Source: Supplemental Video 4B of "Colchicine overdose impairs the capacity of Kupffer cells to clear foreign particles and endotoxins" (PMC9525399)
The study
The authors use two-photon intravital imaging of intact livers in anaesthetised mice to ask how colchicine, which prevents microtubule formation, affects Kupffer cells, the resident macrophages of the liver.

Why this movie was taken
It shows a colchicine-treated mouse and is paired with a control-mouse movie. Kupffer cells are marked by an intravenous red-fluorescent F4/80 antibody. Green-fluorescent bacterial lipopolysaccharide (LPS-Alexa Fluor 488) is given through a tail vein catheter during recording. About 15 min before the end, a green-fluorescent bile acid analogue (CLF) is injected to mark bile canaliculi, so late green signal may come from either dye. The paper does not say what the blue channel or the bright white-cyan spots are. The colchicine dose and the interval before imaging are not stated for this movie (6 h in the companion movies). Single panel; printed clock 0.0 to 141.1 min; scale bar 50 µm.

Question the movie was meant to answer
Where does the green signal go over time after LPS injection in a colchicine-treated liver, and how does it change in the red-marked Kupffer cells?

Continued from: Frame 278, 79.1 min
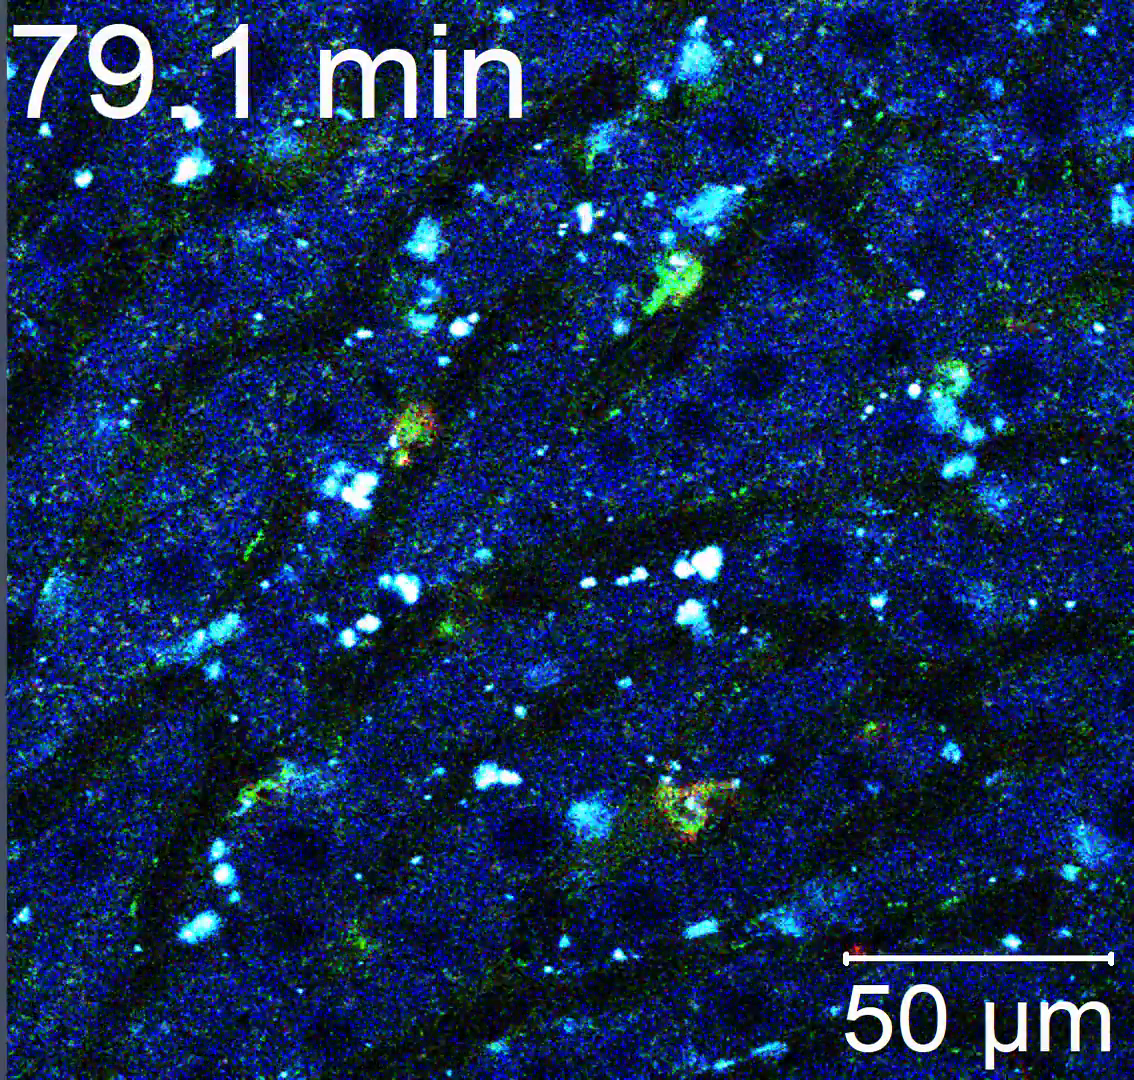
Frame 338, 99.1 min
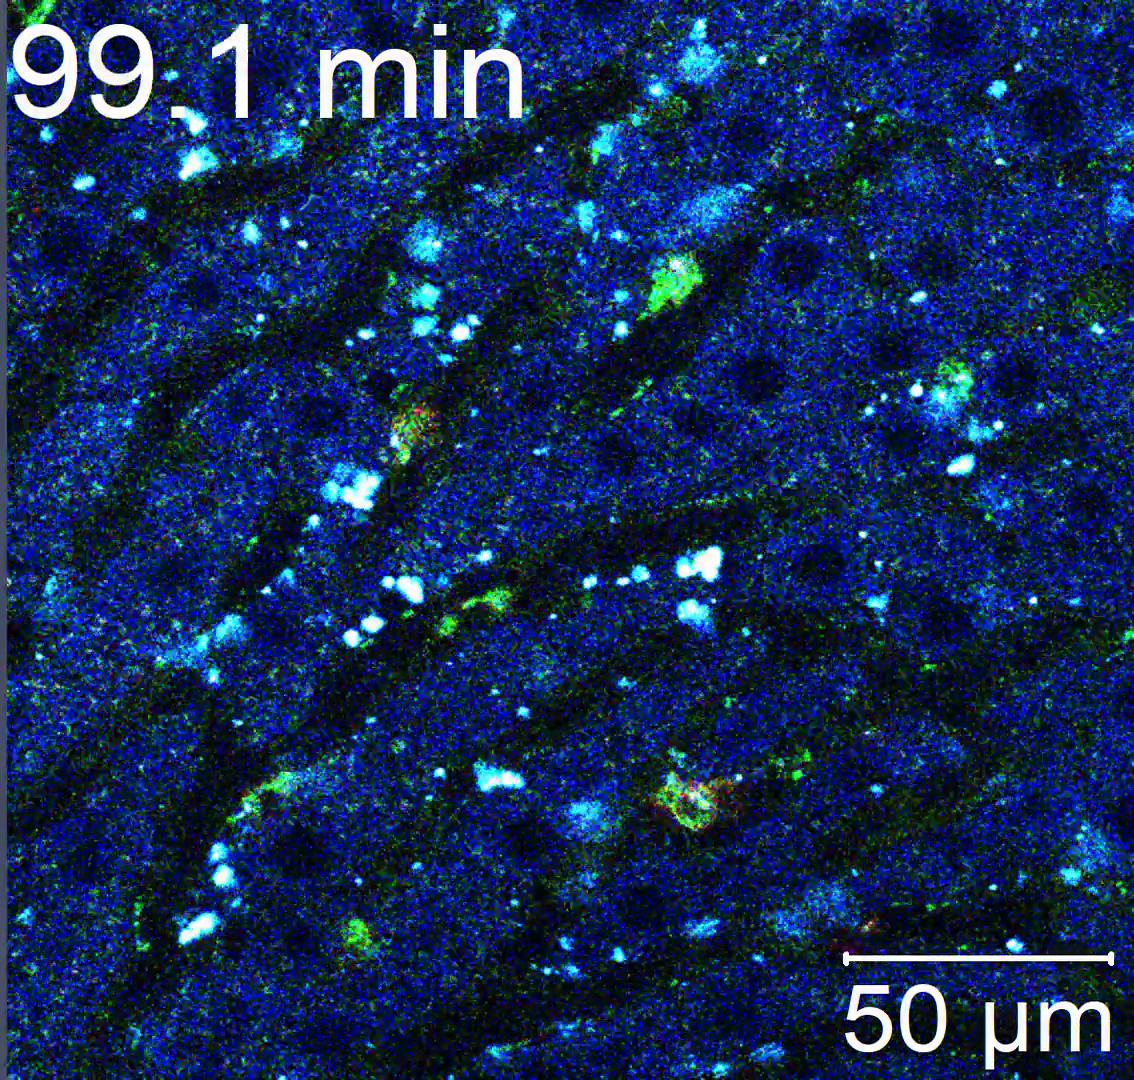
The Kupffer cells are in a holding phase. The cell beside the upper sinusoid stays strongly LPS-positive at the same site, with only a slow dimming in both LPS and F4/80, so bleaching or focus is more likely than release. In the large lower cell, whose gain has now stopped, LPS forms a ring around a dark centre, with much of the remaining F4/80 signal further out. This suggests internalised LPS in endosomes or lysosomes around a nucleus or vacuole, with antibody nearer the surface, though the frames cannot resolve the compartments. Microtubule motors normally gather such vesicles near the nucleus, but this layout alone cannot show whether colchicine changed that.

The rounded pair appears as filled discs at 82.5 min, hollow rings at 85.8 min and discs again at 92.5 min, supporting the shell reading. Its stretched outline at 99.1 min could be a process or another focal slice. At about the same time a small cluster of LPS-positive grains moves roughly 9 µm in a minute along the sinusoid toward the large lower cell, perhaps inside a crawling leukocyte.

LPS dots in the lower-left sinusoid recur at nearly the same sites, favouring wall-bound or endothelial LPS over flowing plasma. Canaliculi remain unmarked, so biliary export is not evident.

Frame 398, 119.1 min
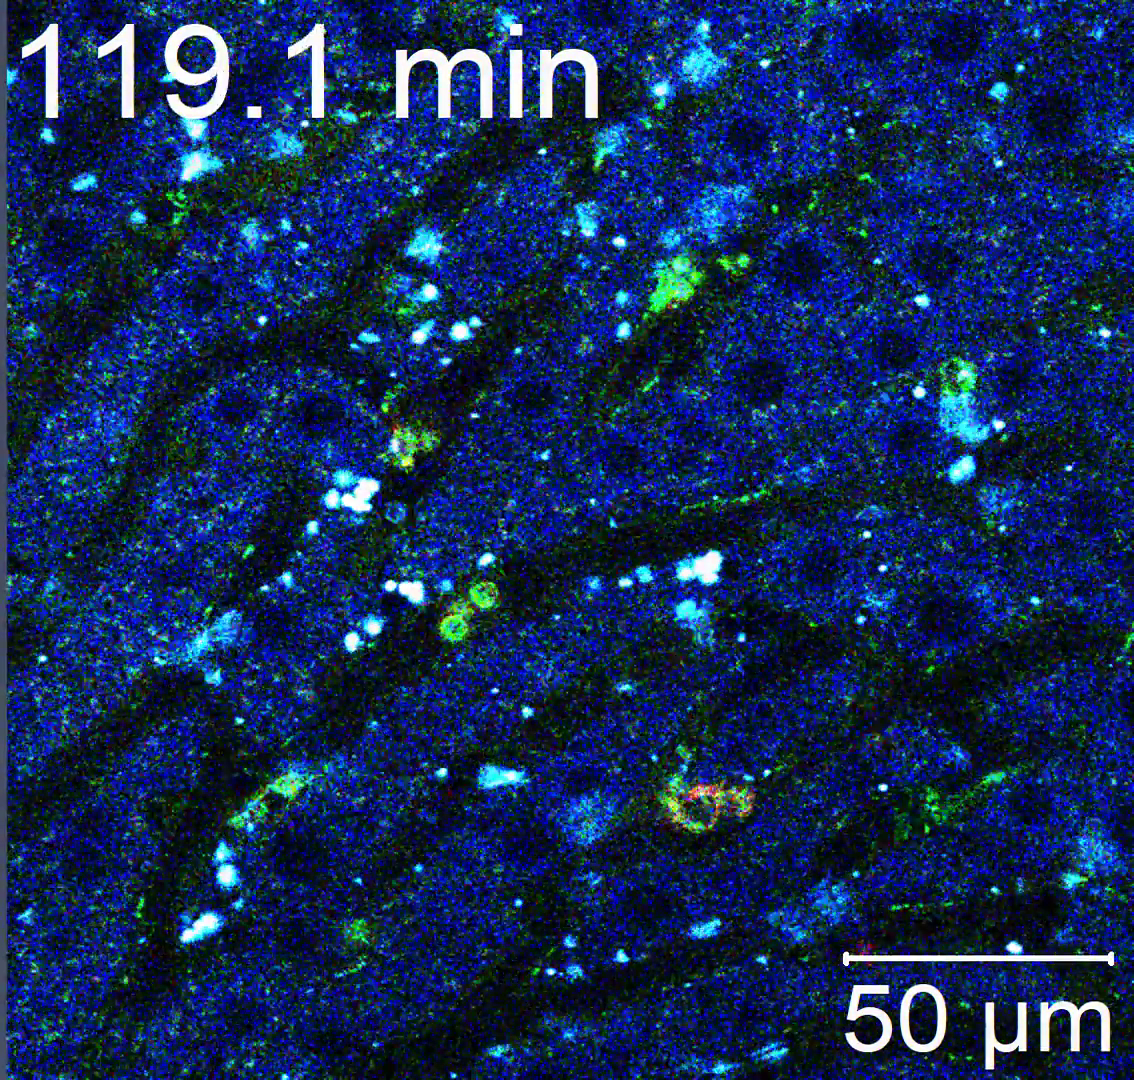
The Kupffer cells are still storing LPS, while another LPS-loaded cell travels through the sinusoids. From about 113 min an irregular LPS-positive body, with little F4/80, enters the vessel on the right. It creeps about 9 µm until 117 min, then stretches out and covers a similar distance in the next 80 seconds, reaching the sinusoid below the branch point at 119.1 min. It moves along the vessel while neighbouring deposits stay in place, so successive slices of a fixed cell cannot explain it. Its speed and changing outline fit a crawling leukocyte that has taken up LPS, probably a neutrophil or monocyte, though no marker identifies it.

The cell beside the upper sinusoid keeps its load with slow dimming, and the cell above the deposits fades at 109.1 and 115.8 min and recovers both times, as expected from focus drift. In the large lower cell, an F4/80-rich lobe appears beside the ringed body at 115.8 min and persists at 119.1 min; it could be a slow extension or another slice. Shells around dark cores recur in the rounded pair.

LPS dashes repeatedly trace the same central sinusoid margin, strengthening the case for endothelial uptake or wall binding. Canaliculi show at most a trace of LPS, giving a useful baseline before CLF.

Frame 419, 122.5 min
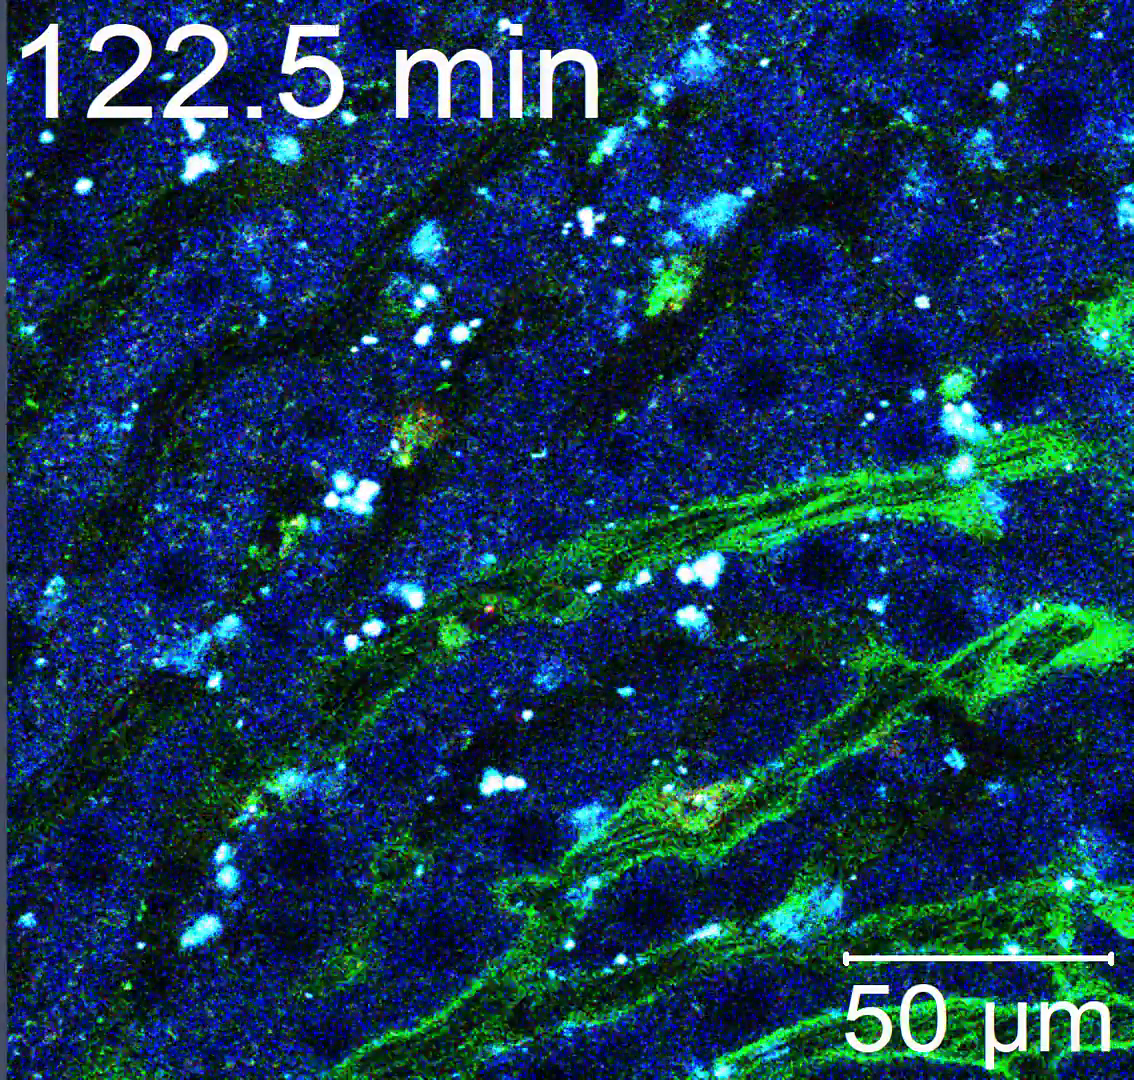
A fresh bolus of dye is entering the liver through its sinusoids, almost certainly CLF, a few minutes before my estimate of 126 min. Vessels that were dark at 122.4 min are brightly filled by 122.5 min, a jump far too fast and too vascular for LPS leaving Kupffer cells. Filling is strongest toward the right and fades leftward, while the upper-left sinusoids remain mostly dark, so blood probably reaches these vessels from the right, perhaps the portal side.

Dye is brightest along the vessel margins, with dark streaks between. This fits dye-excluding red cells in the stream and plasma near the wall; CLF may also be passing through endothelial pores into the space of Disse, beside the hepatocytes. Hepatocytes show no clear gain and canaliculi remain unmarked, so this is delivery before uptake and secretion.

The large lower Kupffer cell is now surrounded by dye, confirming its contact with flowing plasma. From here, added green-channel signal in Kupffer cells cannot be assigned to LPS.

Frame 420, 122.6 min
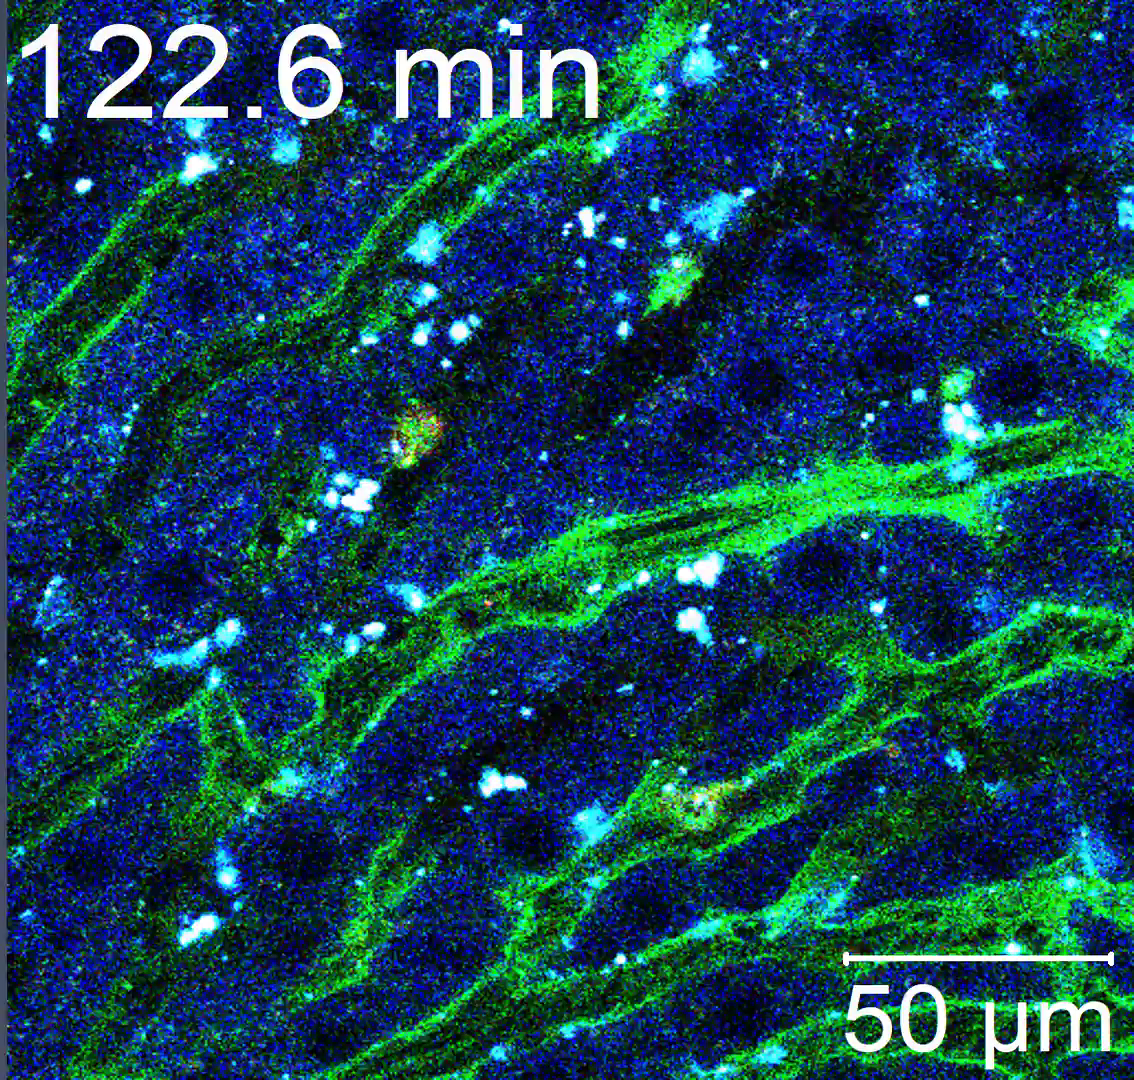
CLF has now spread through most of the sinusoid network within about 0.1 min, so this is still delivery by blood flow. The upper-left sinusoids, nearly dark at 122.5 min, have filled; one is brightest at its upper end and fades toward the lower left, supporting inflow from the upper right or right. Their earlier darkness was therefore a delay in arrival rather than a lack of perfusion.

In the vessels that filled first, dye now stands out as continuous lines along both margins around a dimmer lumen. Red cells moving in the centre of the stream could produce this, but CLF is probably also entering the space of Disse through endothelial pores. Hepatocytes and canaliculi still show no clear gain.

The channel beside the heavily loaded upper Kupffer cell remains dark, as does the one by the cell above the deposits. These may be slow or poorly perfused segments. Both cells look little changed, so their signal is still mostly the LPS they had stored.

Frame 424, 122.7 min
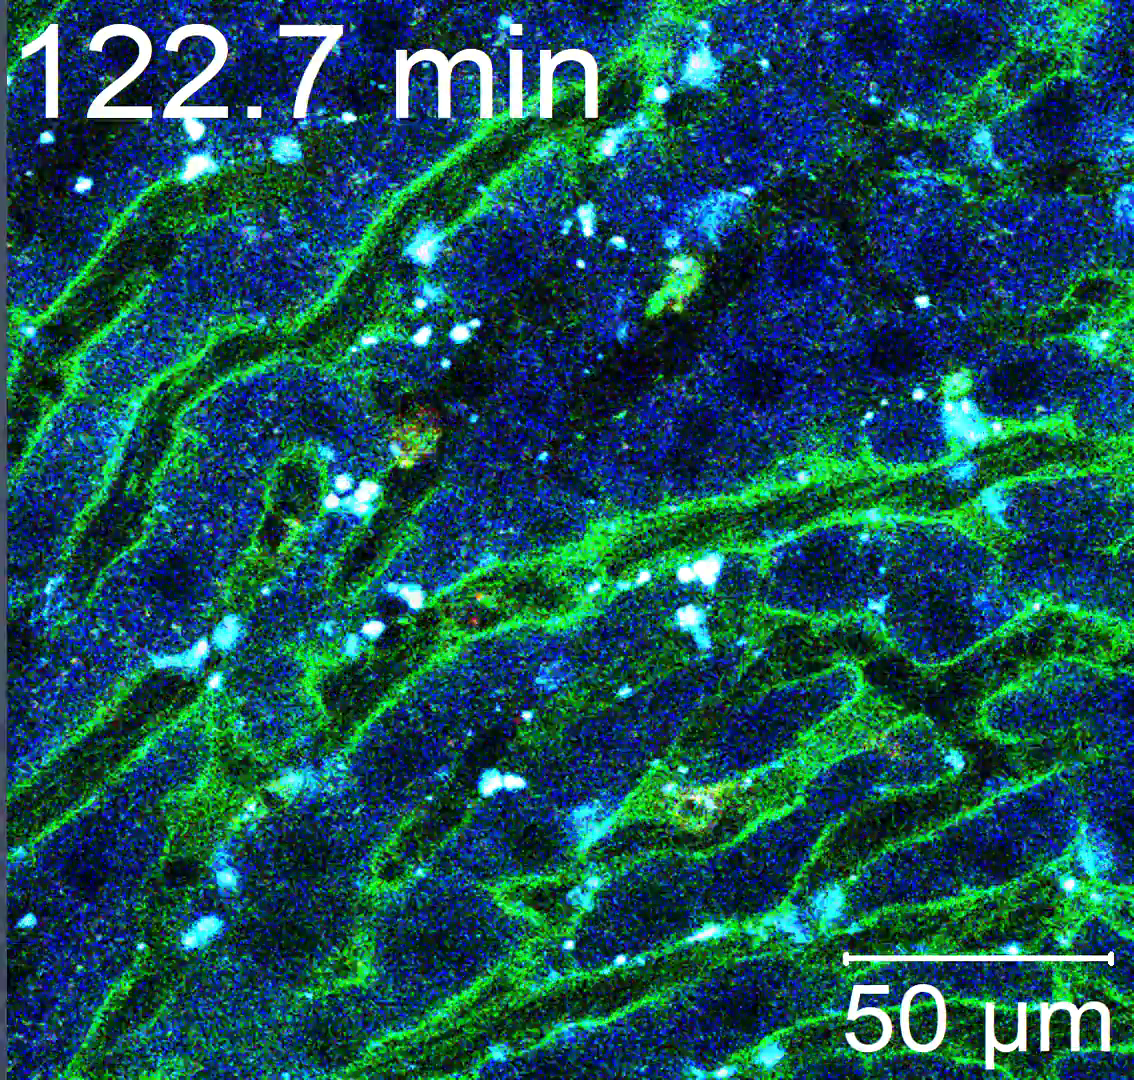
The CLF pulse is beginning to pass, unevenly, and dye is collecting along the vessel margins, so CLF is moving from delivery toward extraction. At the branch point to the right of the large lower Kupffer cell, blood was diffusely labelled at 122.6 min, then the lumen darkens and leaves sharp lines along the hepatocyte borders. The long central sinusoid is still near its peak and the vessel around that Kupffer cell is still filling, so clearing starts in the segment reached first, supporting inflow from the right.

Red cells crowding the centre of the stream would not easily explain lines that outlast the plasma signal. CLF is therefore more likely in the endothelium and space of Disse, or at the hepatocytes' sinusoidal membrane. In normal mouse liver CLF also passes through a short stage of enrichment there before it enters hepatocytes (PMC5316407). A faint haze in some hepatocytes beside these lines, mainly on the left, may be the first uptake; canaliculi remain unmarked.

Dye now also lines the channel below the Kupffer cell above the deposits, so that segment was slow rather than unperfused. The channel beside the heavily loaded upper Kupffer cell stays dark.

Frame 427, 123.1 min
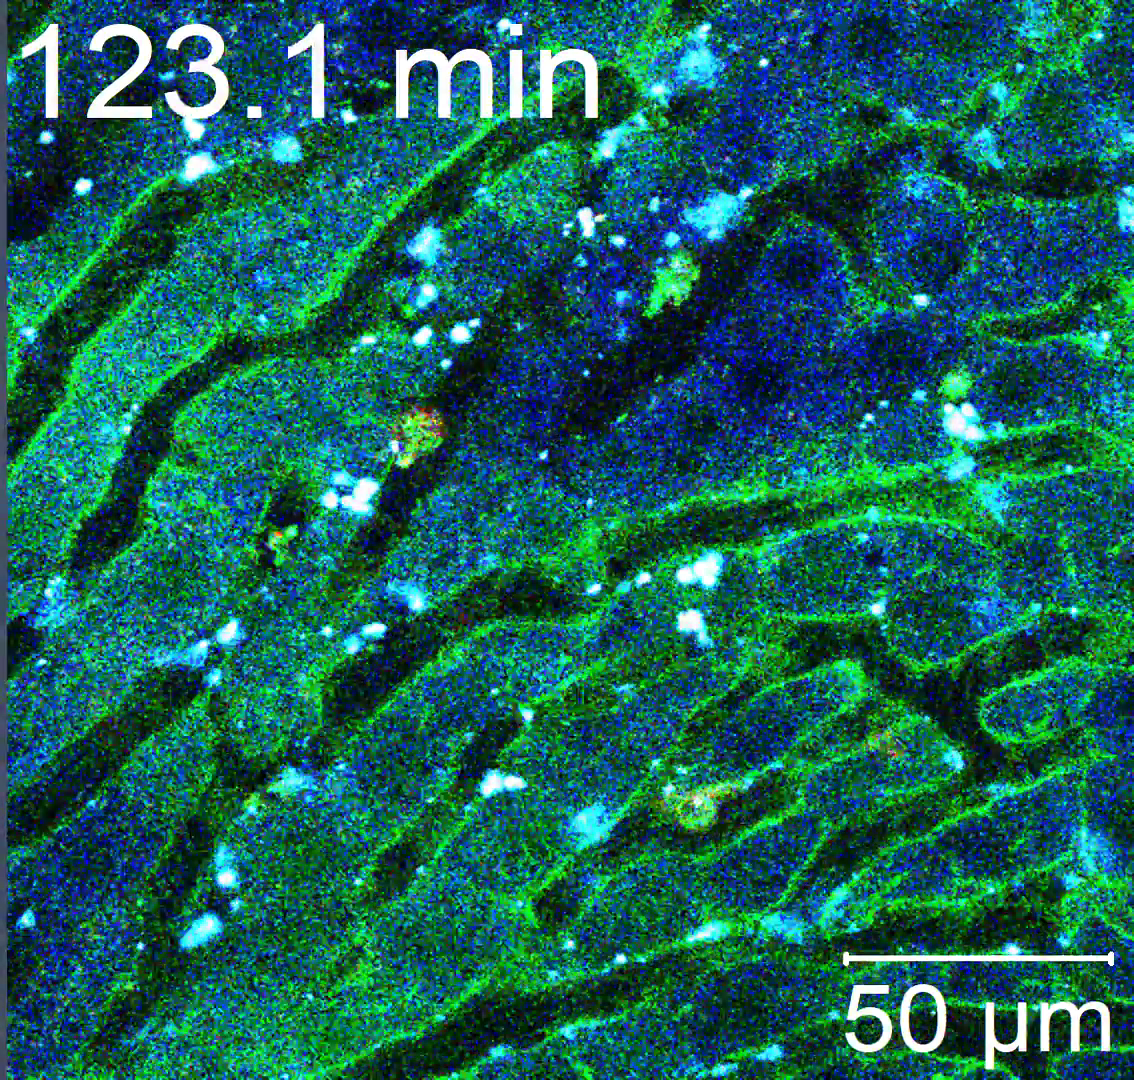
Hepatocytes are now taking CLF out of the blood, moving the dye from vessel to cell within about half a minute. By 123.1 min a diffuse haze fills most plates, strongest on the left and lower left, while the lumens of many sinusoids darken and their marginal lines weaken. This supports extraction through the sinusoidal membrane, probably by bile acid and organic anion transporters already in place, so rapid uptake need not depend on microtubules.

Uptake is uneven. Plates on the right keep sharp margins and fill less, although blood reached them early, so arrival time alone does not explain the pattern; transporter zonation is one possibility. Beside the heavily loaded upper Kupffer cell, the channel stays dark and the hepatocytes gain only slightly. That channel received LPS at 1.4 min as well as its neighbours did, so its flow has probably fallen or stalled since.

The lower Kupffer cell keeps its LPS and F4/80 pattern, with no obvious CLF accumulation. A faint line inside one plate end on the right may be the first marked canaliculus; elsewhere canaliculi remain unmarked.

